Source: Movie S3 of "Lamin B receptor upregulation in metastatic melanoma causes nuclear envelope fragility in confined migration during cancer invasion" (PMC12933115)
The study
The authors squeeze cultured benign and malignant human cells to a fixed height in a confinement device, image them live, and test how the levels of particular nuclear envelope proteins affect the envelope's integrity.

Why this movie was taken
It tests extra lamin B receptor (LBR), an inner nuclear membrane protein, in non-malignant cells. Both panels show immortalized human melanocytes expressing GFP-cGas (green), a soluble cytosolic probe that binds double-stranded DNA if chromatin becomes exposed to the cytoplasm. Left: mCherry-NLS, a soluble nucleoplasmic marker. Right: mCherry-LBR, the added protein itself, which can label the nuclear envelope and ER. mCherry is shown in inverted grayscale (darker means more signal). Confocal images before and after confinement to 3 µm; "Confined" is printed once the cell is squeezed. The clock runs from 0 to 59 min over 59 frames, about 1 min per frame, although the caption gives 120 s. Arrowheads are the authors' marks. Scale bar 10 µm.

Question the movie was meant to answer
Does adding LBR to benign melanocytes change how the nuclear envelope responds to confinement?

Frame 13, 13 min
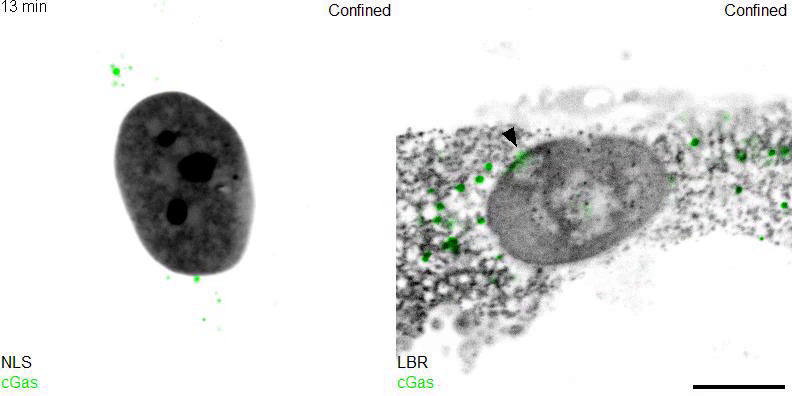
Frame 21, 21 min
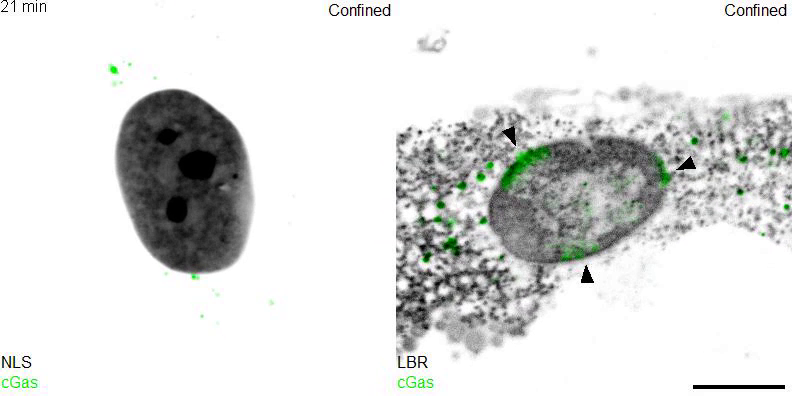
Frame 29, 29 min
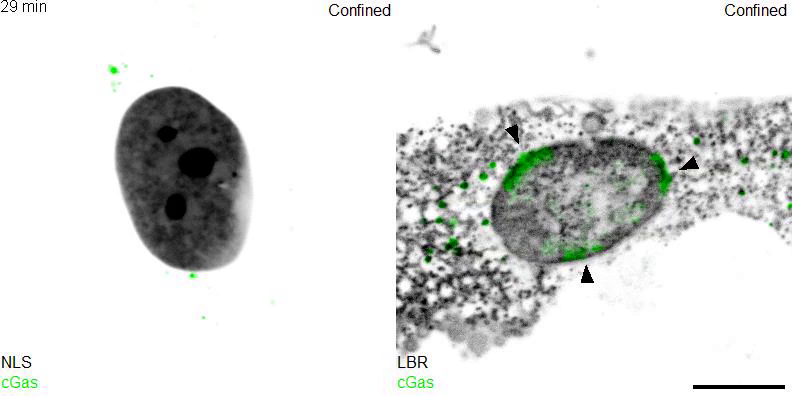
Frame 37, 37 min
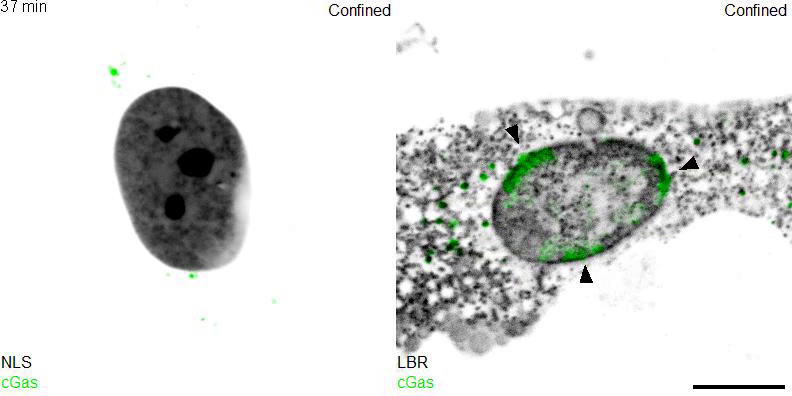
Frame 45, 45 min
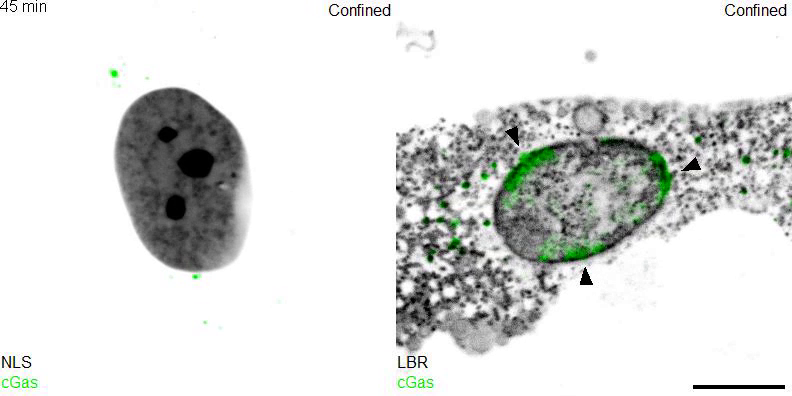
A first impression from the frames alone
New cGAS sites keep appearing after the first breach, which should already have relieved nuclear pressure. Seen: cGAS appears at about 11 min, then at separate sites by about 16 and 17 min, and as a faint strip from about 33 min, while the nucleus narrows early and then holds its outline with no bleb. Established: a first rupture normally lets nuclear contents out and lowers the pressure that drives further rupture. Inference: later sites suggest continuing envelope disassembly or membrane retraction, not pressure-driven bursting; this differs from the common bleb-then-burst route. Alternatively, cGAS enters once, diffuses inside and settles on favoured rim chromatin, so the patches would not mark separate holes.

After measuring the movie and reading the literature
Squeezed nucleus is breached at several places, successively
In one squeezed pigment cell given extra LBR, the DNA probe cGAS lit up several stretches of the nucleus one after another without a visible bulge bursting, at four of six places roughly where the LBR signal had thinned; later breaches in an already leaking nucleus also occur in this paper's other cells.

The tests that would decide this (a hole marker, a soluble nuclear reporter, bleaching, viability, other LBR melanocytes) cannot be run on these files, so mechanism is untested and the count is one cell.

What is seen is firm. After squeezing, cGAS appears at one flank of the LBR nucleus at about 11-12 min, at the lower flank at 14-16, the far end at 16-18 and an upper strip at 26-36 depending on threshold. At frame 17 three components are disconnected; the lower patch is joined to a weak central signal, so it may not be a separate entry. No bleb is visible. Nuclear area fell 10% before the first cGAS and little after frame 17.

Such later sites are not surprising. In the S1 melanoma cell, one of five foci starts after nuclear NLS has dropped by 40-45%, at an existing bleb. Two of three cells with reliable traces are staggered; S2 WT is not. Fig. 4A prints a burst at 8 min after one at 6. Multiple ruptures behaving as independent events are published (PMC8928808). Late sites alone therefore say little about pressure.

The distinctive part is that LBR haze over this nucleus clears in patches. By frame 17, 29 of 36 cGAS-positive blocks had lost at least 15% of it, against 32 of 131 others, and none of 71 rotations or reflections matched. The result survives 10-20% thresholds but not 25%. It is mainly an interior effect: at the rim it is 6/10 against 4/26, and 1/10 without colour correction. Clearing came first in 53 of 107 cGAS blocks, later in 36, never in 15, and 45 blocks cleared without cGAS. Four of six sites fit; the right end (1/7) and upper strip (0/3), the late rim sites that matter most, do not.

I infer, at about 40%, that LBR-bearing envelope thins or retracts locally as part of a wider membrane change, since ER texture shifts just before cGAS enters. Ordinary multi-site rupture with unseen blebs is close behind. Spread from one entry is disfavoured by absent distance order and immobile nuclear cGAS (PMC9617480). Cell injury may underlie all of it.

The authors mark three sites with arrowheads and show this cell in Fig. 3J, but plot only cells with foci. Their confined mCherry-LBR cell in Fig. 4H has blebs, and neither ruptured LBR-construct cell in S5 repeats the pattern. What remains new is one bleb-free example worth counting.

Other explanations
1. Ordinary independent multi-site rupture under confinement, blebs small or out of plane (about 30%). For: S1, S2 siCHMP2A and Fig. 4A are staggered; independent ruptures are published; right end and upper strip open without haze loss. Against: those foci sit on visible blebs; here none, and area had already fallen 10%.
2. One or two entries, then spread inside and binding to favoured chromatin (about 15%). For: centre and lower patches joined; Fig. 3J, shown brighter, has cGAS across much of the nucleus. Against: no distance order, isolated right patch, immobile nuclear cGAS. Not excluded for the lower patch.
3. General cell injury or death as sole cause (about 12%), possibly also the driver of the leading reading. For: ER texture jump and bleb-haze fall around first cGAS. Against: cell outline and puncta persist to frame 59. No viability test.
4. Display, drift or colour-mixing artefact (about 3%) for the cGAS patches: control regions flat, shifts small. Colour mixing does matter for the rim LBR test (6/10 corrected, 1/10 uncorrected).

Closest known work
Nearest: PMC8928808 (opened). Same: several ruptures in one nucleus, fitted as independent events that need no pressure explanation. Different: blebs/scars counted after pore migration, no LBR, no live order. Left as new: only the bleb-free, patch-by-patch appearance beside clearing LBR, in one cell.
PMC9617480 (opened by passages): cGAS marks induced ruptures locally; nuclear cGAS immobile. Single induced sites.
PMC13352952 (opened by passages): commentary; LBR clusters and blebs.
PMC12933115 (source, opened): bleb-then-burst model.
PMC13761373 and PMC7028370 (search openings only): blebs form first then rupture repeatedly; envelope pried off the lamina in starfish oocytes.

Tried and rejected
A per-pixel haze-loss map relative to frame 10 was dominated by outline shrinkage; replaced by the block test. Fisher p-values ignore spatial correlation, so the rotation null is used. Association no longer significant by frame 59 (92/107 v 45/60, p=0.09). The idea that clearing reliably precedes cGAS was rejected (53 before, 36 after, 15 never). First bleb-haze region missed the bleb, re-placed in a check. Automatic onsets in other movies were spoiled by drift and granules; replaced by a check for S1 and S2, where only S1, WT and siCHMP2A are usable. The left-hand nucleus carries NLS and is no control for LBR clearing.

